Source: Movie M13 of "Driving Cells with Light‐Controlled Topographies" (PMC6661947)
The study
The authors print arrays of azopolymer micropillars (4 µm × 4 µm, 1.3 µm high) on glass-bottom dishes. Polarized 532 nm laser light elongates the pillars along a chosen direction, with living cells on board. They then film how cells behave on the altered topography.

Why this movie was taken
It belongs to the experiments on epithelial colonies. MDCK cells (dog kidney epithelium) express LifeAct-Ruby (polymerized actin) and H2B-GFP (nuclei). Display colours appear swapped: nuclei look red, and actin looks green. The green oblique lines are most likely autofluorescent pillars elongated into rows. Left: microscopy with a clock in hours, 0 to 62.5 h, about 15 min per frame. Right: a plot, blank at first, of coloured dots and a cluster of coloured arrows; these probably mark positions and orientations of cell divisions, but the meaning of the colours is not stated. No scale bar is visible.

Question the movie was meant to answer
How are cell divisions oriented relative to the direction of the deformed pattern as the colony grows?

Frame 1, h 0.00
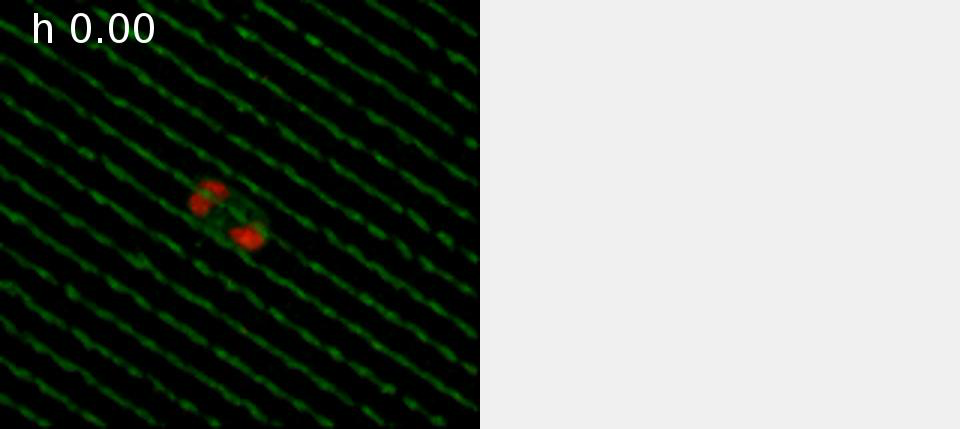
This is the founding stage of an epithelial colony: a tiny island of two MDCK cells sits alone on bare substrate whose pillars have been drawn out into nearly continuous parallel ridges, about 9 µm apart if the array matches the paper's scaled companion movie. MDCK cells grip the substrate through integrins and each other through E-cadherin, with actin linking both, so daughters normally stay together and build a sheet. H2B-GFP marks chromatin, and LifeAct-Ruby marks actin filaments, though here it must be read against the ridges' own probable autofluorescence.

The experiment asks whether the ridges bias division. In other work, cells round up in mitosis, and cortical dynein complexes (LGN/NuMA) pull the spindle toward an axis set by the cell's earlier adhesion and shape; in MDCK cells E-cadherin contacts recruit LGN and can steer the spindle by themselves [PMC5216124]. Topography that stretches cells could therefore steer where daughters are placed, and contact with neighbours could compete with that cue as the colony fills in.

At present the island spans only about two ridge spacings and is modestly longer along the ridges, with faint actin between its nuclei. One end holds a single chromatin mass and the other a pair of lobes whose combined area is similar, so the pair is probably one cleft nucleus crossed by a ridge. Nothing looks like condensed mitotic chromosomes, and the empty plot suggests no division has been scored yet.

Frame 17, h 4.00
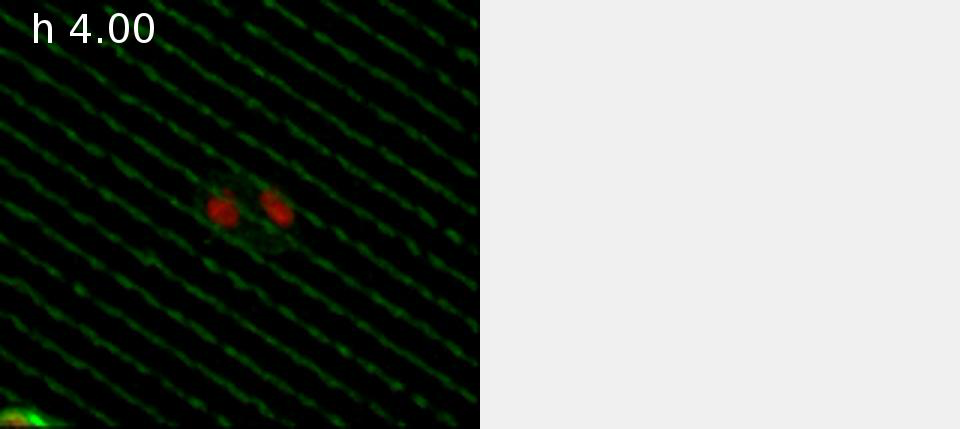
The two founding cells stay joined but keep rearranging, without dividing. Each carries one nucleus whose lobes appear and fade, often where a ridge passes. The ridge may be indenting the nucleus, though ridge signal, or light absorbed by the azopolymer, could make or exaggerate the cleft.

The line joining the nuclei starts near the ridge direction and at 1.5 h lies about 15–20° to one side of it. It then turns steadily the other way, faster at the end: between 3.25 and 4 h alone it swings by nearly 120°. Followed from frame to frame, the two nuclei have roughly exchanged ends of the island by 4 h, so the cells slid around each other. In other epithelia, joined cells also rotate together without confinement, as in T84 colonies [PMC9943890]; actomyosin-driven migration at the free edges and cadherin at the junction could do this here, but part of a turn does not establish steady circling. Ridges clearly do not lock nuclear positions, even though the actin outline stays roughly elongated along them.

At the lower-left edge, actin-rich neighbouring cells repeatedly enter and withdraw, suggesting a mobile margin nearby. The plot remains empty.

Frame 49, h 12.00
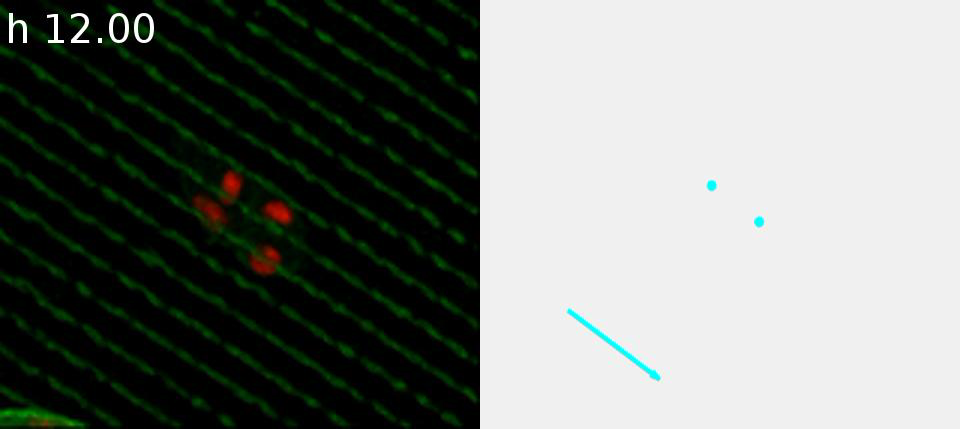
Both founders have now divided 45 minutes apart, making a four-cell colony, as expected of sisters with nearly matched cell cycles. Before that the pair first swung back, undoing about 110° of its turn between 4 and 6.5 h, so it was rocking rather than circling. Rearrangement then slowed, and the nuclei grew by roughly a third to a half, probably through S/G2 growth. By 10 h they lay side by side straight across the ridges, each elongated along them. Clefts running with the ridges persist, although ridge signal still contributes.

One cell's chromatin was a compact, irregular prometaphase-like mass at 10.75 h, and by 11 h it had split into two bars far apart, on an axis about 6° off the ridges. The plot does not mark this division. The sister condensed at 11.5 h and separated its chromosomes by 11.75 h within about 1° of the ridges, which the plot does mark. By 12 h there are four smaller nuclei, the later pair still brighter and more compact.

In other MDCK experiments an E-cadherin contact alone turns the spindle to point at the contact [PMC5216124]. Here the contact probably ran along the ridges, yet both spindles lay parallel to it, so ridge-elongated shape or adhesion probably outweighed the junction. Two divisions cannot establish a bias.

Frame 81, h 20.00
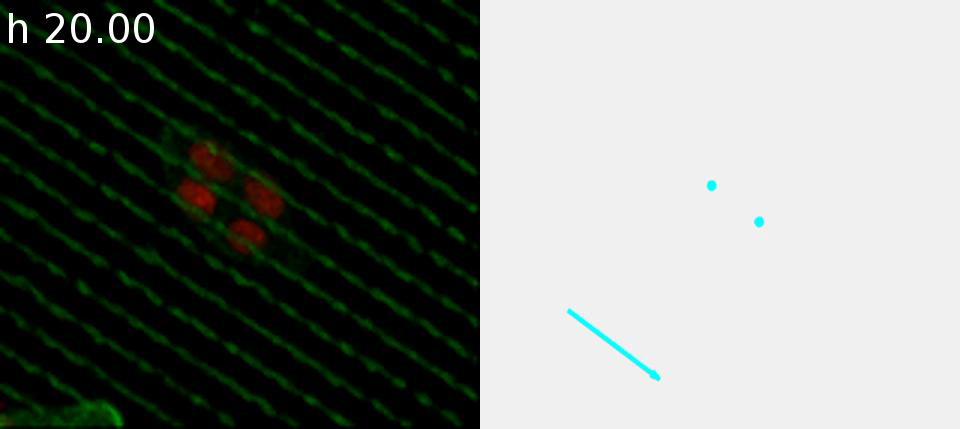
The four cells have returned to interphase and are growing toward their next division while they reshuffle within a cohesive island. The compact, bright chromatin of the youngest daughters relaxes by 13.25 h, and by 20 h all four nuclei are larger and more evenly labelled, consistent with post-mitotic decondensation followed by G1/S growth. No colony cell enters mitosis.

Nuclear positions change repeatedly until about 17.25 h, with pairs crowding together and separating, then settle into much the same arrangement from 18.75 to 20 h. Junctional cohesion plus migration probably lets cells slide past one another without dispersing. The faint actin outline stays elongated along the ridges, and most nuclei also lean that way, typically within about 12° of them, but one lay 40–50° off at 18–19 h, so topographic guidance is loose. This mixing would blur sister orientation after division, so only axes read at chromosome separation can be trusted.

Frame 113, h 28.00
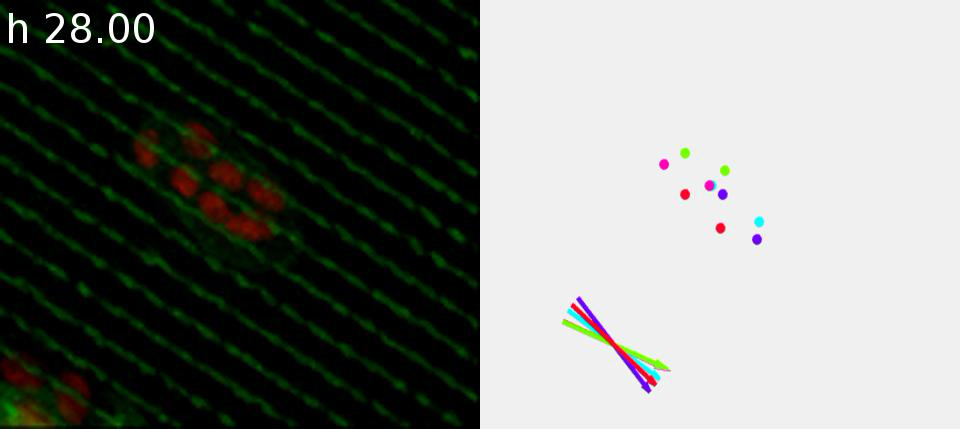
All four cells divide between 21.25 and 25.75 h, taking the colony to eight in one loosely synchronized round, as expected of close relatives whose cycles are starting to drift apart. The first division stands alone: at 21.25 h two compact chromatin bars lie far apart along the ridges, an anaphase or telophase caught before movement could blur its axis, and their nuclei re-expand by 22.75 h. More than three hours later the other three follow within an hour, separating at 24.75, 25 and 25.75 h. One of them passes through a ring of chromosomes at 24.75 h, the prometaphase arrangement seen end-on, before its sets part. Eight nuclei are visible by 26.75 h; at 28 h one elongated mass is probably two overlapping.

The plot captures this round fully, marking each division one frame before its chromosomes part. At separation the axes lie about 11°, 16°, 20° and 8° off the ridges, so the round is consistently aligned, if a little looser than the founders' divisions. That supports a bias, probably through ridge-elongated cells positioning cortical spindle forces, but related cells crowded in one elongated island are not independent tests, and neighbours may contribute.

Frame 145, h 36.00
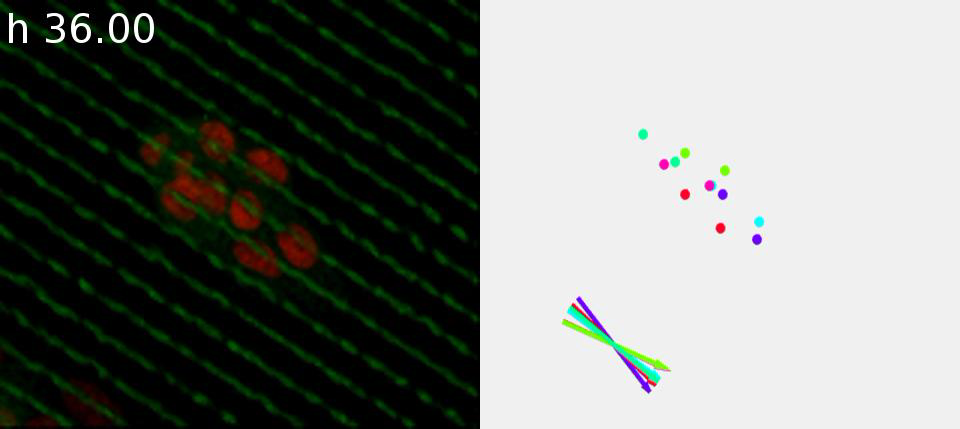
The colony spends most of this interval in interphase growth, then starts a third round of division with a single cell. Eight separate nuclei are countable at 29.25 h, confirming the overlap suspected at 28 h. They enlarge through 33.25 h, probably as cells pass through S/G2, and rearrange from rows along the ridges into a less ordered cluster with some nuclei tilted off them. Until then the island is at its most stretched: its nuclei spread nearly three times farther along the ridges than across.

At 34.75 h one cell at the island's upper-left end carries a compact chromatin bar lying across the ridges, a metaphase plate with its spindle along them: by 35 h it has split into two sets on an axis within about 5° of the ridge direction. By 36 h two small nuclei there bring the count to nine. This edge cell has fewer flanking neighbours, so substrate-guided shape could dominate, but that is a guess.

One cell dividing ahead of seven shows synchrony weakening. Condensed chromatin in the neighbouring colony at 29.25 and 30.75 h goes unscored, so the plot apparently follows only this island.

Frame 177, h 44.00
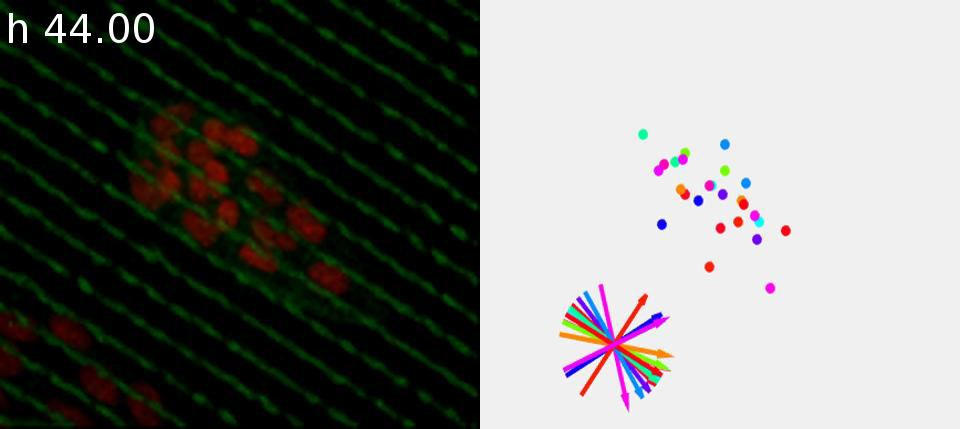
The colony completes its third round of division, going from eight cells to about sixteen, and the alignment of division with the ridges largely breaks down. The seven remaining cells separate their chromosomes between 38 and 43.25 h, four of them within the single hour from 39.5 h. At 40 h, two facing chromatin bars mark an anaphase about 20–25° off the ridges. At 41.25 h, a metaphase plate lies across the ridges and splits along them by 41.5 h. A condensing nucleus at 42.75 h precedes the last division.

Of these seven axes, only one falls within 10° of the ridges. Two are 20–30° off, one about 45°, two about 60°, and one nearly perpendicular. That last one follows an end-on chromosome ring at 40.25 h and leaves two ragged, unequally bright sets, so its spindle may have tilted out of the plane. The axes are read as the chromosomes part, so later shuffling of daughters cannot explain the scatter. The earlier bias therefore weakens as the island crowds, although its outline stays elongated along the ridges. Probably neighbours' junctions and packing now position cortical spindle forces, overriding substrate cues. Loosely aligned divisions near both ends undermine my earlier guess that edge cells follow the ridges best.

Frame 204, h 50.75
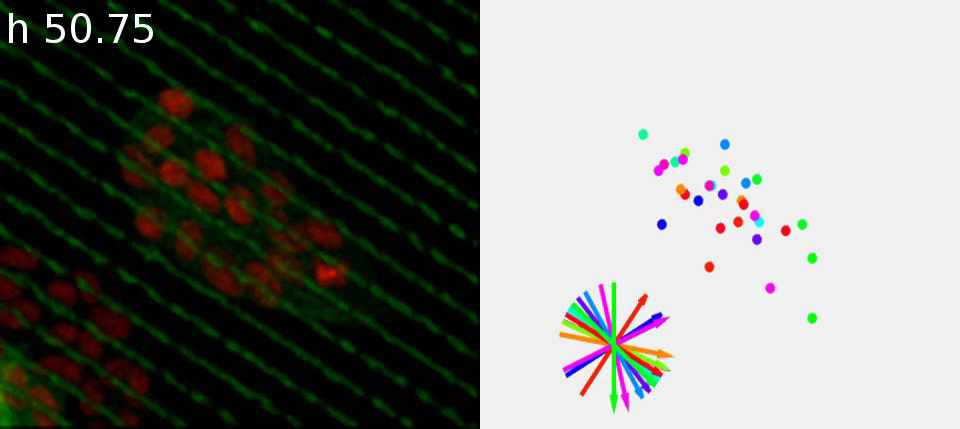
The colony spends most of this interval in interphase growth, then begins a fourth round of division on its right flank, toward the lower-right end. Its nuclei spread into a looser, more regular arrangement, and about sixteen are countable at 46.25 h, supporting the earlier estimate. The cells probably settle as they re-spread after mitosis and rebuild junctions. Once settled, their elongated nuclei point along the ridges, typically within about 10°, so the scattered divisions just before did not reflect a loss of topographic alignment in interphase.

One cell forms a chromatin plate across the ridges at 48.75 h and separates its sets by 49 h, about 10° off the ridge direction. At 50.75 h, another cell near the lower-right end has bright, clumped chromatin. The axis scored there lies nearly 60° off the ridges, but the chromosomes have not separated yet. One division near the ridge axis and one scored far from it suggest that topography is still a weak cue for the spindle, with neighbours or local shape probably competing.

Several neighbouring-colony cells show condensed bars at 49.5 h, again unscored, while that colony crowds closer.

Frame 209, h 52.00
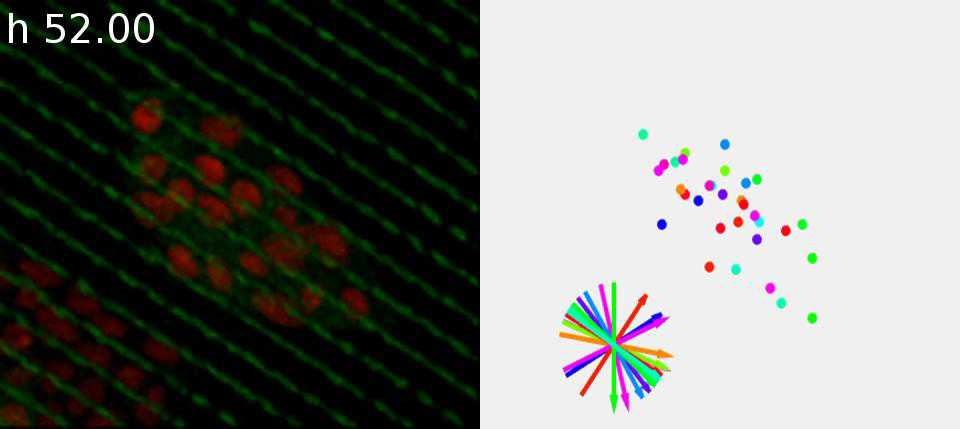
Two more cells carry the fourth round forward at the colony's lower-right end, on very different axes. The condensed cell at 50.75 h has separated its chromosomes by 51 h, with the two sets well apart and almost 60° off the ridges, confirming the axis I could not verify. Its nuclei re-expand by about 51.5 h, and the daughters seem to shift partway back toward the ridge direction, so late nuclear positions can misstate a spindle axis.

A close neighbour forms a chromatin plate lying across the ridges at 51.5 h, then separates its sets nearly along them by 51.75 h, so its metaphase spindle already pointed that way. By 52 h its nuclei are re-forming, bringing the colony to about nineteen cells.

Nearby cells on the same ridges thus orient differently, which fits local shape and junctions setting cortical pulling forces more than topography alone, though cell outlines are too faint to test this.

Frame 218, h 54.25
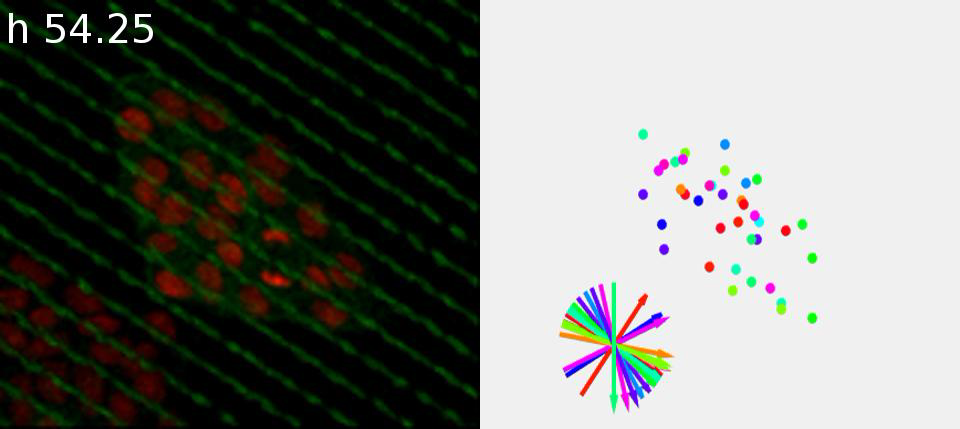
The fourth round of division gathers pace, with three more mitoses bringing the colony to about 22 cells and spreading from its lower-right end to its left flank. The dividing cells come from large, dim nuclei, consistent with chromatin swelling through G2. At 53.5 h, the left-flank cell shows a metaphase plate, and by 53.75 h its two sets lie about 35° off the ridges. At 53.5 h a cell at the lower-right end already has one bright chromatin bar and a dimmer partner, 15–20° off.

A third cell goes from clumped chromatin at 54 h to two separated, parallel bars at 54.25 h, so its anaphase axis, about 55° off the ridges, is caught directly. Its interphase nucleus had been elongated closer to the ridges, so nuclear shape did not predict its spindle. Rounding, neighbour tension or junctional cues may have redirected cortical pulling, though none is visible here.

The plot marks each of these divisions one frame before separation, as it has done throughout, which also explains the early entry at 50.75 h.

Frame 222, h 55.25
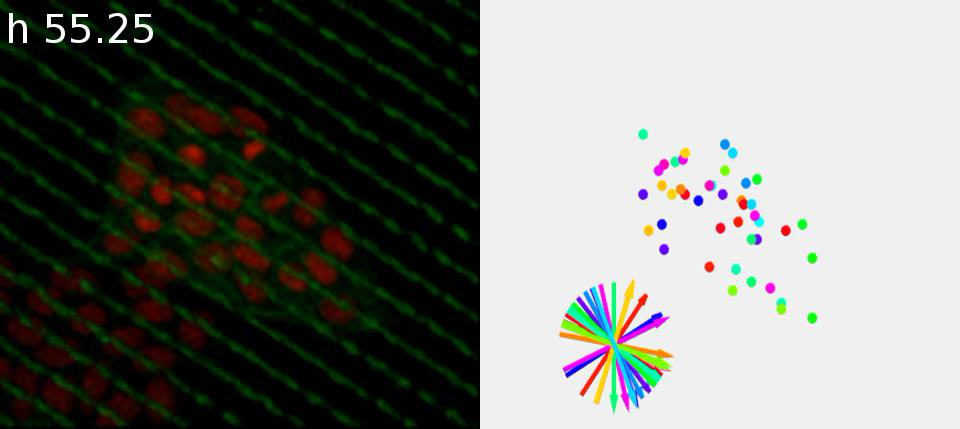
Three more cells divide within an hour, bringing the colony to about 25, and the fourth round now sweeps its upper half, with none of the three axes following the ridges. Two close neighbours on the left side divide one after the other. The first separates two chromatin bars by 54.75 h; the second goes from clumped, condensing chromatin to separated sets between 54.75 and 55 h. Both axes lie about 75–80° off the ridges and almost parallel to each other. A third cell, farther right, holds a plate-like mass oblique to the ridges at 55 h, and its sets separate about 35° off by 55.25 h.

Such agreement between neighbours suggests a shared local cue, perhaps tension or packing that elongates both cells across the ridges, although chance could match two axes. Cell shapes are too faint to decide. By 55.25 h the chromatin is rounding into compact daughter nuclei, while the neighbouring colony lies close to this flank and might add to the crowding.

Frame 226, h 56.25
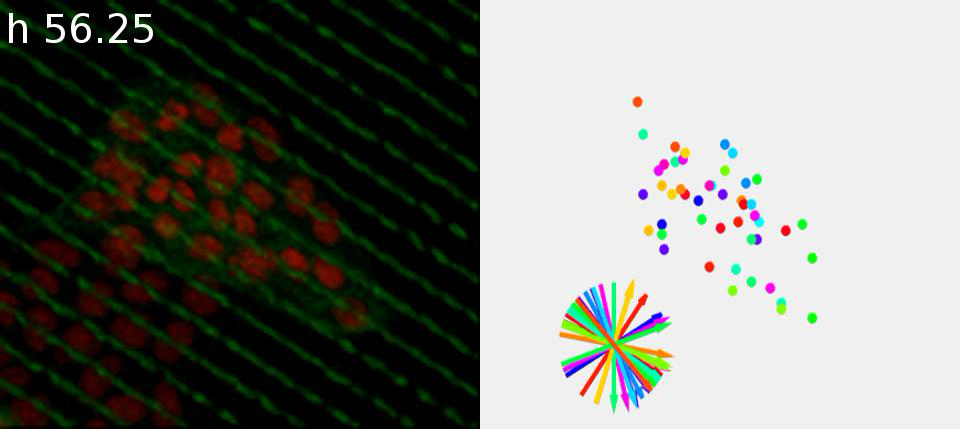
The fourth round continues with one completed division in the colony's interior, bringing it to about 26 cells, while another cell near the upper edge prepares to follow. The interior cell has a large, dim nucleus until 55.5 h and irregular, clumped chromatin at 55.75 h. By 56 h, two separated, narrow daughter masses lie on an axis about 50° off the ridges, so the spindle again did not follow the topography. Their axis is nearly unchanged at 56.25 h.

The cell near the upper edge shows bright, patchy chromatin by 56.25 h, probably prometaphase. Its axis is already scored, about 15° off the ridges, but no chromosome separation is visible to confirm it. The earlier daughters are leaving mitosis: the bar-shaped set on the right becomes an oval nucleus by 55.5 h, consistent with rapid envelope re-formation and decondensation. Another mottled mass toward the lower right could be condensing chromatin or two overlapping nuclei.

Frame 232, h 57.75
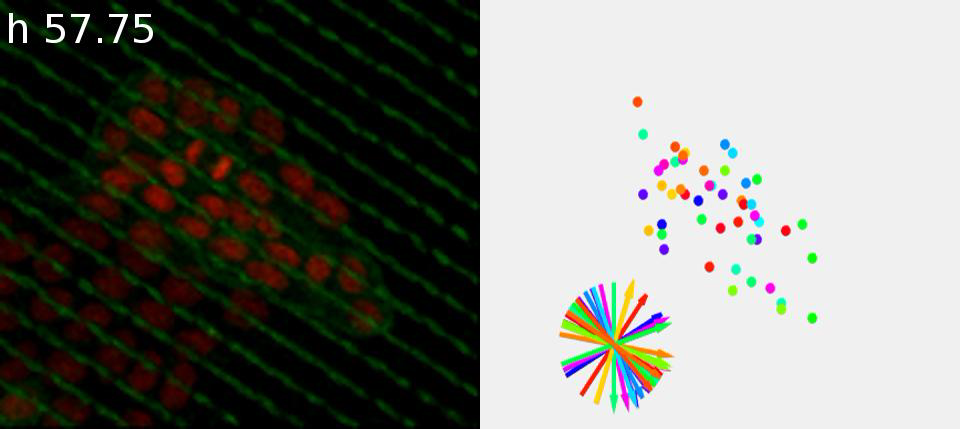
The fourth round continues with two divisions that both lie near the ridge direction, taking the colony to about 28 cells. The upper-edge cell goes from patchy chromatin at 56.25 h to two compact, widely separated sets at 56.5 h, roughly 15–20° off the ridges, confirming its early-scored axis. Its daughter nuclei are already dimmer and re-expanding by 56.75 h.

A second, interior cell keeps a large, dim nucleus until 57.25 h, condenses its chromatin by 57.5 h and reaches anaphase by 57.75 h. Its parallel chromatin bars lie across the ridges and separate within about 5° of them. Crowding therefore does not abolish alignment. Many surrounding nuclei are also elongated along the ridges, so local cell shape may align with the topography here and help guide cortical pulling, but two divisions do not show a restored bias.

The mottled lower-right mass resolves into two oval interphase nuclei without bright condensed bars, favouring overlap over mitosis.

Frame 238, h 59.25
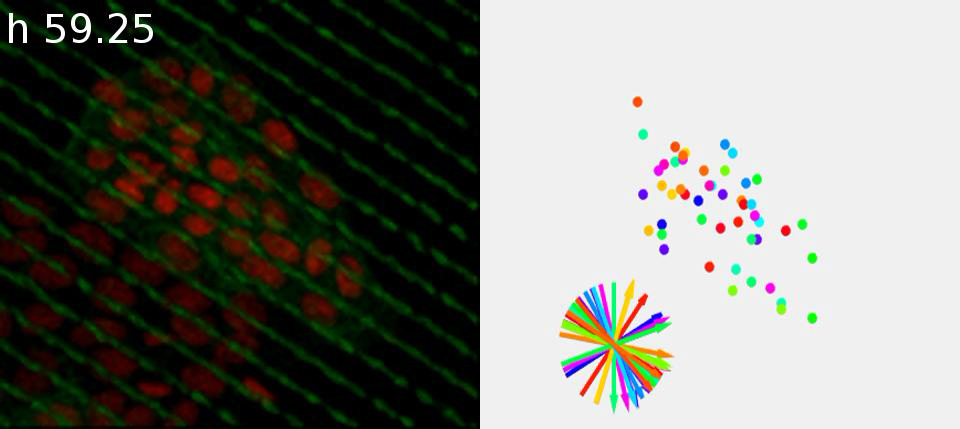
The colony pauses mitosis and remodels, with no new division scored and about 28 cells remaining. The interior pair leaves anaphase quickly: its two chromatin sets move from about 9 to 16 µm apart by 58 h, then round into compact nuclei by 58.25–58.5 h that dim and enlarge, consistent with envelope re-formation and decondensation. The line between the sisters drifts from within about 5° of the ridges to roughly 10° off, and one nucleus turns from lying across the ridges to closer along them. This shows again how post-mitotic movement blurs the spindle axis.

The lower-right tip nucleus moves inward by about one and a half ridge spacings (roughly 13 µm) while upper-left nuclei advance outward, leaving a shorter, broader colony. Ridges evidently do not fix its elongated shape; migration at the free edge, coupled through junctions, probably drives this.

On the left flank, a crowded chromatin mass becomes irregular by 59.25 h. Overlapping nuclei, early condensation or nuclear fragmentation could each explain it.

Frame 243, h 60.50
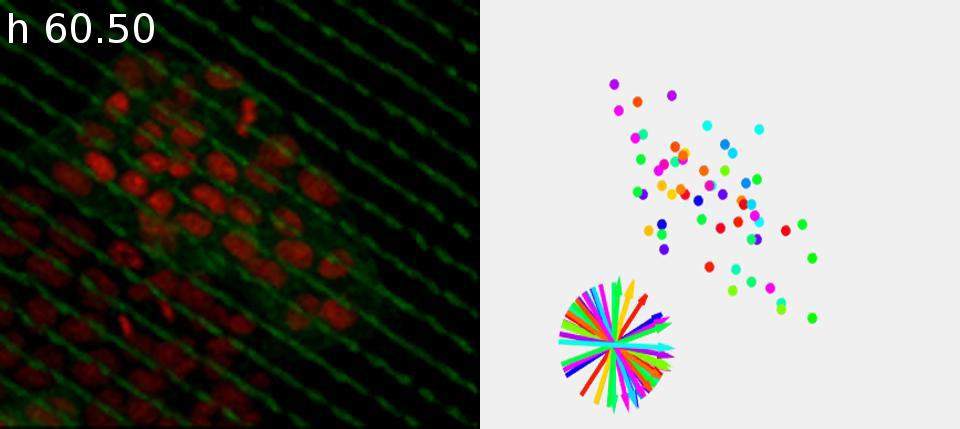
The fourth round surges toward completion in the upper-left half: three cells finish dividing, making about 31, and a fourth is in mitosis. If my count holds, it is the last of the sixteen to divide.

The irregular left-flank mass becomes two compact chromatin sets by 59.75 h, about 60° off the ridges, so it was probably condensing rather than fragmenting. In the same quarter hour, clumped chromatin near the upper edge splits into two widely separated bars about 25° off. At the upper-left margin, a plate-like mass at 60 h gives way by 60.25 h to two masses roughly 20–25° off, one dimmer. The fourth cell goes from a large, dim nucleus to a lumpy plate within 15 minutes. Its early-scored axis, about 30° off, is perpendicular to that plate, but its chromosomes have not separated.

Three of four axes thus cluster 20–30° from the ridges, neither random-looking nor tightly guided. Topography may still bias the spindle while neighbours deflect it, but four divisions cannot separate these cues.

